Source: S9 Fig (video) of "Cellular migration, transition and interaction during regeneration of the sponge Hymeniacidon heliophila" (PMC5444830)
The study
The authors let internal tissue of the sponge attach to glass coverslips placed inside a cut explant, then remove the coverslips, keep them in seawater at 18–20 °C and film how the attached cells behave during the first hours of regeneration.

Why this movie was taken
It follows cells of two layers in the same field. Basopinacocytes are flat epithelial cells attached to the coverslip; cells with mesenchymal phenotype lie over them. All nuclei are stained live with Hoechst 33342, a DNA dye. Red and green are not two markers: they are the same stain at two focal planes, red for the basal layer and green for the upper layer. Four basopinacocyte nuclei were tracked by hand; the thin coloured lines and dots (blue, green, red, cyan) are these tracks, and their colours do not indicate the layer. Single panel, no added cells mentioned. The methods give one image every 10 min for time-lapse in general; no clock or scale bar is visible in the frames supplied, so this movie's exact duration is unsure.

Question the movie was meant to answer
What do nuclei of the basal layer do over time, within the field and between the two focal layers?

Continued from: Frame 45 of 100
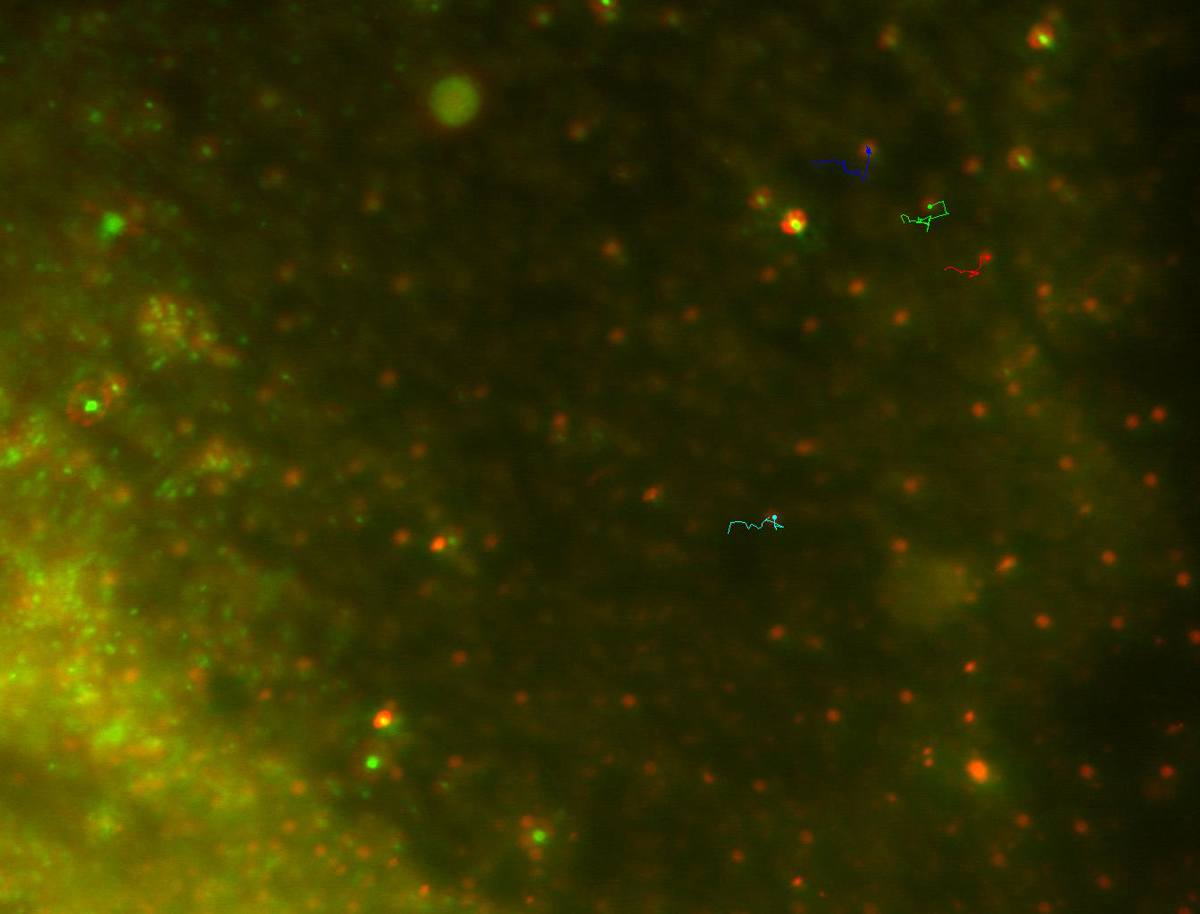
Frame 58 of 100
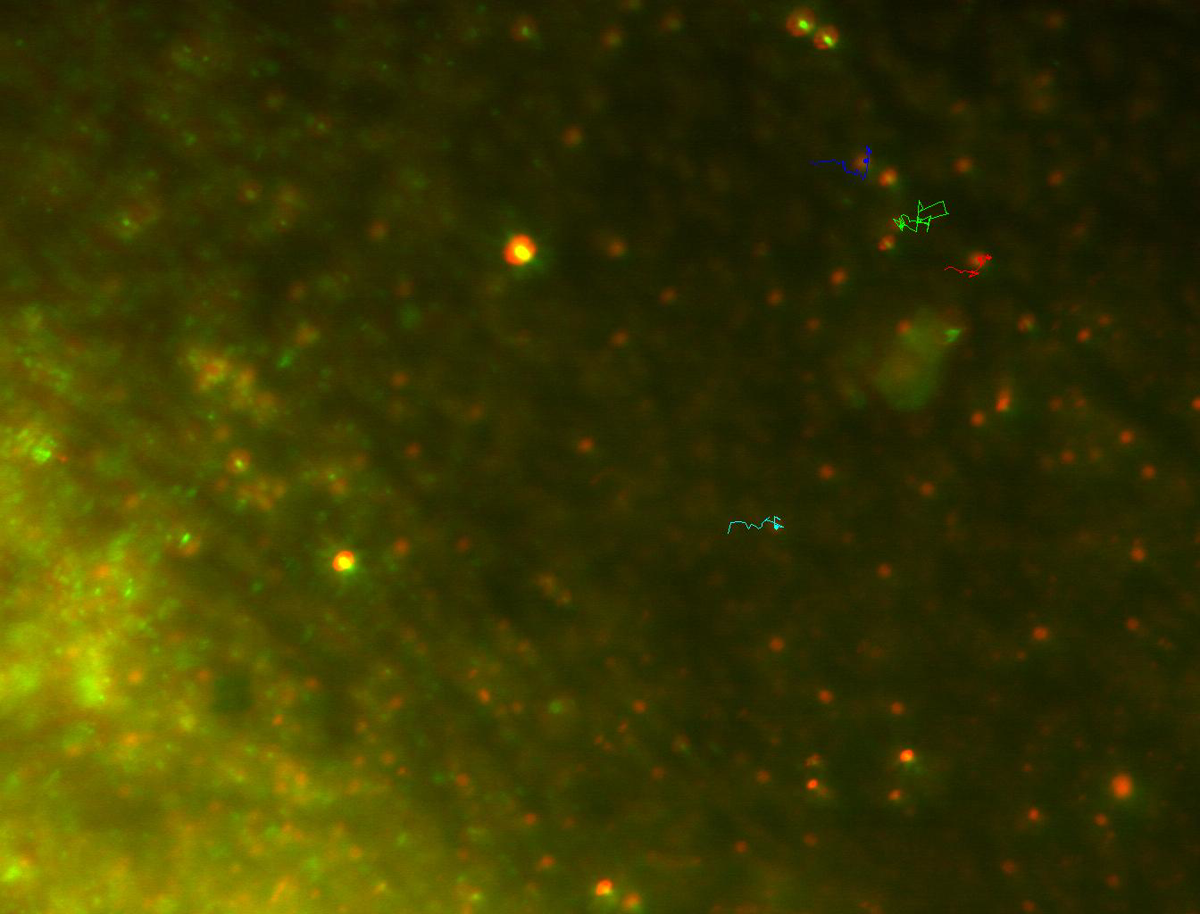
Mobile cells, probably mesenchymal, now cross the open epithelium quickly without carrying basopinacocytes along. The bright nucleus near the uppermost track lingers, then speeds up across the sheet and passes the isolated tracked nucleus, which only wobbles; a passing cell therefore need not push a basal one. The second tracked nucleus makes the largest shift, zigzagging back toward the mass. None of the four clearly leaves the basal plane.

Another bright nucleus leaves the crowded side and accelerates outward, while a large one crosses more steadily from a different margin. Near the mass, three mobile nuclei line up briefly before dispersing. Beyond the uppermost track, two bright nuclei travel off together; a pairing of cells or an unseen division could explain this. The intensely bright nucleus turns back after its outward run, as a crawling cell can.

A lobed body, the earlier one or one like it, shows in two successive exposures, far apart and in different shapes, so it moves freely above the sheet and probably bends, tumbles or contracts.

Correction: the large hazy body slides past basal nuclei toward the tracked group, so it is not a fixed drift marker either.

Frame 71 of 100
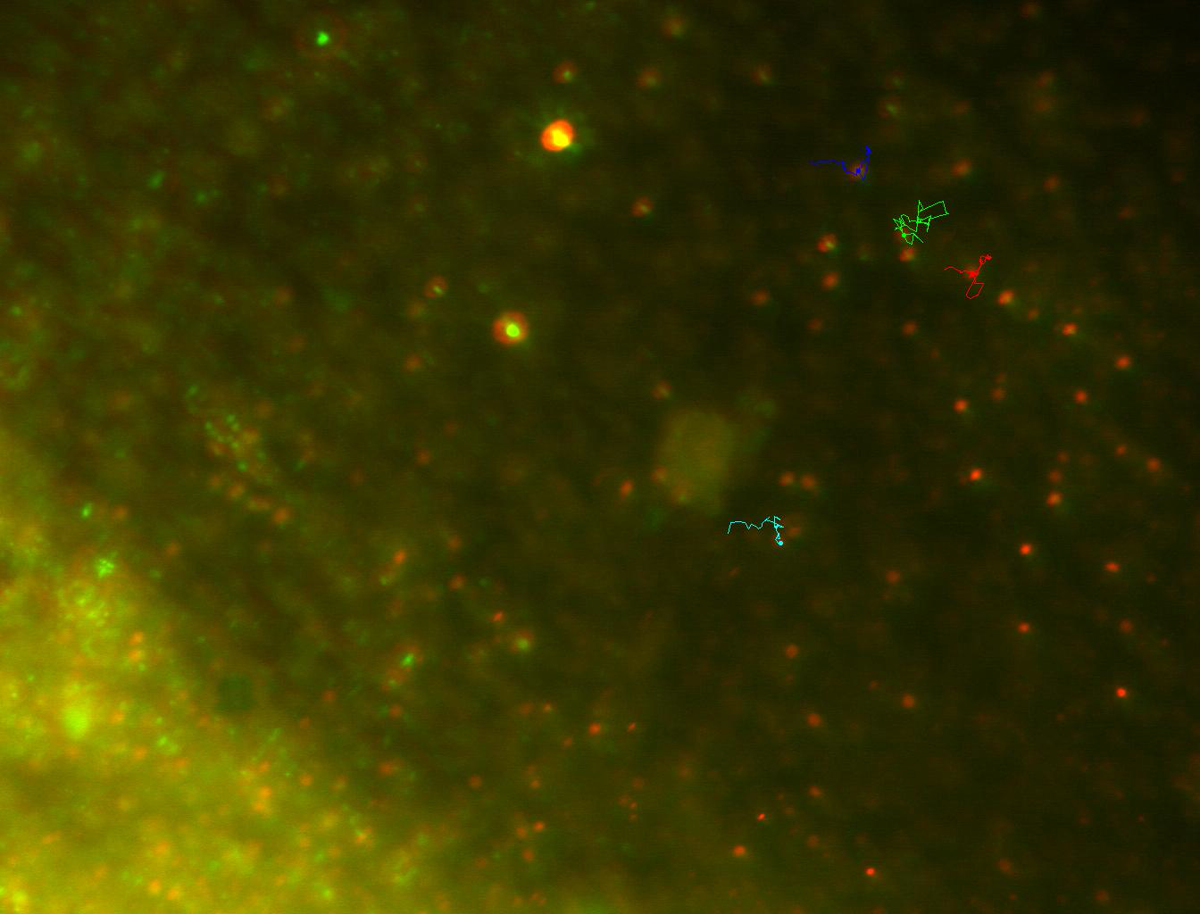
Basopinacocytes keep adjusting locally while mobile cells, probably mesenchymal, cross above or among them. The third tracked nucleus, beside the strand's old position, makes a loop and partly returns, and the second shuffles within its old territory. The uppermost hardly moves, even though a bright nucleus touches its position and then lingers nearby. The isolated one steps sideways once before the hazy body reaches it, then barely moves as that body passes, so contact with the body did not start the step. None clearly changes plane.

One bright nucleus runs steadily outward along the mass and exits. Another enters from a different margin and advances at a more even, slower pace, while a third creeps. Such different speeds point to individual crawling.

The mass stops spreading: its border draws back along its upper flank, where the fine-point cluster shifts the same way, while its lower flank only holds its place. Compaction or contraction of the tissue probably explains this, beginning on one side.

The hazy body alternates between narrow and bright, and broad and faint, with nuclei visible through it. It may be a thin flake turning above the sheet, though active shape change is possible.

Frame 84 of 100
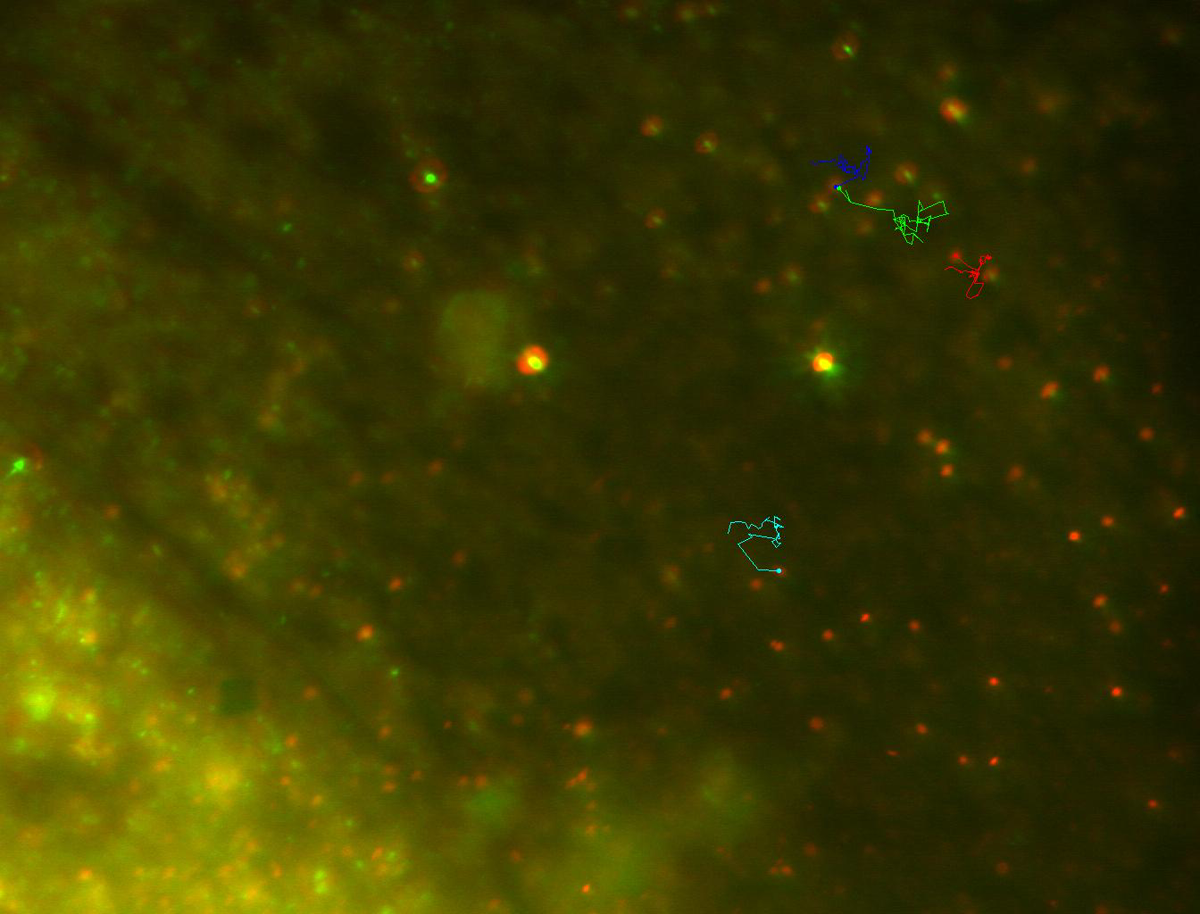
Basopinacocytes now rearrange more clearly within the epithelium. Several basal nuclei beside the isolated track move outward together and spread away from the centre, leaving a nucleus-poor area, probably as cells crawl or change shape; that tracked nucleus first steps back toward the mass, then turns outward behind them. The second track runs within a few exposures to the uppermost one, and both markers end on what looks like one nucleus. Other nuclei pass close to both paths, so at least one of these tracks has probably changed cell, unless two nuclei overlap there; from here those two paths no longer follow single cells with certainty.

Mobile cells, probably mesenchymal, continue independently. One large bright nucleus crosses the sheet steadily, while a small upper-plane nucleus follows a similar direction at about half the speed. A third only shuffles while the hazy body, now heading back toward the mass, passes it and slows, so the body does not carry that cell along.

The mass's bright border draws back further, now slightly on its lower flank too, consistent with contraction, though new upper-plane haze appears along its lower edge. No tracked nucleus clearly changes layer.

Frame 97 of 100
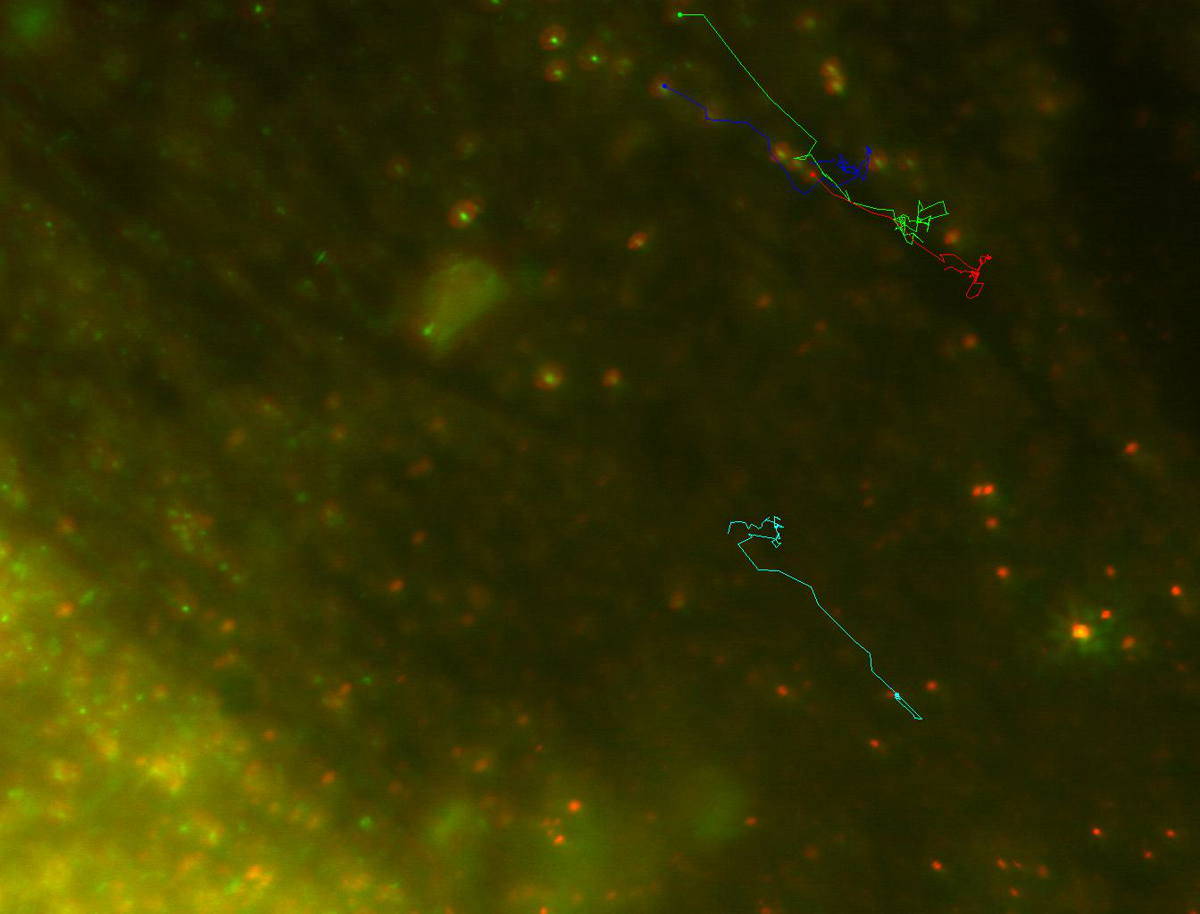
Basopinacocytes now travel across the sheet in two opposing groups. Nuclei around the three upper tracks run one way; the isolated tracked nucleus and its neighbours run the opposite way, then it stalls and backs up slightly. Nuclei near the mass barely move, excluding stage drift. Both groups run roughly parallel to the mass's border, emptying the centre: cells may be crawling apart, or tension may be stretching the sheet. The uppermost and second markers stay on one nucleus for several exposures before parting, so their long paths show that nuclei travel but not which cell made each run.

The mass keeps withdrawing, and the hazy covering layer pulls away from the far corner, leaving a clear dark margin; faint straight streaks run parallel to the border. A layer drawn together under tension would look like this, although aligned crawling cells could too. Spreading followed by inward migration is known in this species [PMC13582140].

The uppermost tracked nucleus now shows a broad basal-plane ring and sits among upper-plane-focused nuclei. It may have risen, but a tilted sheet would look similar.

A bright mobile nucleus heads the isolated nucleus's way, slowing steadily. The large nucleus beside the hazy body dims in place while a smaller one arrives from farther out and passes it, so no division is seen.

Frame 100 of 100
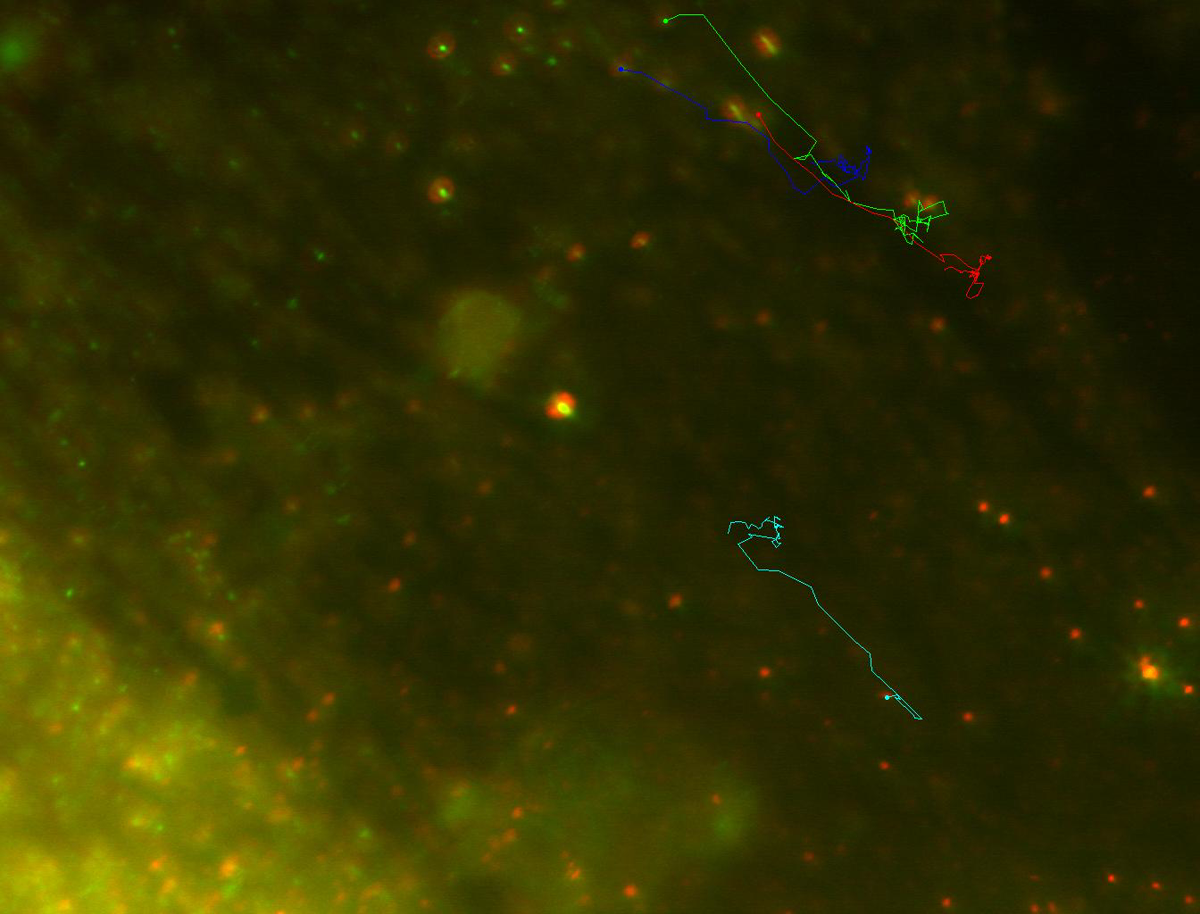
The basal epithelium is still pulling apart, but not uniformly. The third tracked basopinacocyte keeps a steady pace, the uppermost advances less far, and the second hardly moves until a small last step. On the opposite side, neighbours continue outward, some slowing, while the isolated tracked nucleus slips back slightly and the gap to its nearest outward neighbour widens. Unequal movement fits crawling or locally varying tension better than one rigid shift. The mass and the covering haze keep withdrawing meanwhile.

Beside the hazy body, the large nucleus shines brightly again in almost the same place, while the smaller passing one travels steadily away. A brief change of focus or of the cell's height explains this better than division. Below, another bright nucleus, probably mesenchymal, accelerates outward along the mass.

The uppermost tracked nucleus ends faint near nuclei with sharp upper-plane centres and basal-plane rings, so a change of layer remains unproven. The movie does show basal nuclei lying nearly still until tissue spreads over them, then wobbling locally for a long period, and finally travelling far within the sheet.

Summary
Flat basopinacocytes form a thin epithelium on the glass, over which brighter, mobile cells, probably mesenchymal, crawl independently. The frames carry no clock; companion movies of the study with the same number of frames show 10 min per frame and end at 16.5 h, so this movie probably lasts about 16.5 h.

At first the basal nuclei keep their neighbours and share only a small, slowing shift, which is probably stage drift. A crowded, probably multicellular mass spreads in from one side, and a diffuse tissue edge runs ahead of it, crossing the whole field between about frames 15 and 46 (~2.5–7.5 h). Basal nuclei are nearly still ahead of this edge and lose their fixed pattern as it passes. Until about frame 71 (~12 h), tracked nuclei then wobble, zigzag and loop near home, while mobile cells pass in several directions. The mass stops spreading around frames 58–64 and draws back, first on one flank. From about frame 78 (~13 h) a nucleus-poor area opens in the basal layer, and nuclei run apart in two opposite directions. Crawling, tension from the retracting tissue, or both could drive this. No force was measured. Outward spreading of inner tissue, then inward migration, is known in this species [PMC13582140].

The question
Basal nuclei do not stay fixed. They are almost still until covered, move locally for hours, then travel far within the sheet, in opposing groups. This part is answered: far-side nuclei that had not moved rule out drift for the first individual movements, and nearly still nuclei near the mass rule it out for the late runs. Individual histories are less sure, because the uppermost and second tracks share one nucleus at frames 84–86, so at least one of them probably switched cell.

Exchange between layers is not settled. Three tracked nuclei end near nuclei with sharp upper-plane centres and basal-plane rings, so they may have risen. However, nuclei already became more upper-focused toward that corner from the first frames, so a tilted sample explains much of it. Overall, the movie answers the question partly.

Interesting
1. Basal cells start moving as the tissue edge reaches them (frames 31–45): three of the four tracked nuclei then move about four times farther per exposure. The covering cells may pull on the sheet, or signal to it. The timing is fairly certain; the cause is a guess. Membrane labelling, and comparing areas where the advancing tissue is removed, would test it.

2. Basal cells separate while the mass and the covering layer withdraw (frames 78–100). The sheet may be under tension, or its cells may switch to crawling. Laser cuts and myosin inhibition could separate the two.

3. Mobile cells cross the epithelium without reliably displacing it. One passage coincides with a basal shift (frame 42), but another leaves the isolated nucleus only wobbling (frame 58). They may crawl on a separate surface above the basal cells. I am fairly sure of the independent movement, less of cell identity. Confocal stacks with membrane dye and cell-type markers would test this.

4. A rounded cluster of fine DNA-stained points leaves the mass as a unit (frame 42), then shifts with its retracting border (frame 71). It could be a choanocyte chamber or a cell carrying bacteria; confidence in either is low. Actin staining for choanocyte collars and bacterial 16S rRNA in situ hybridisation would discriminate.

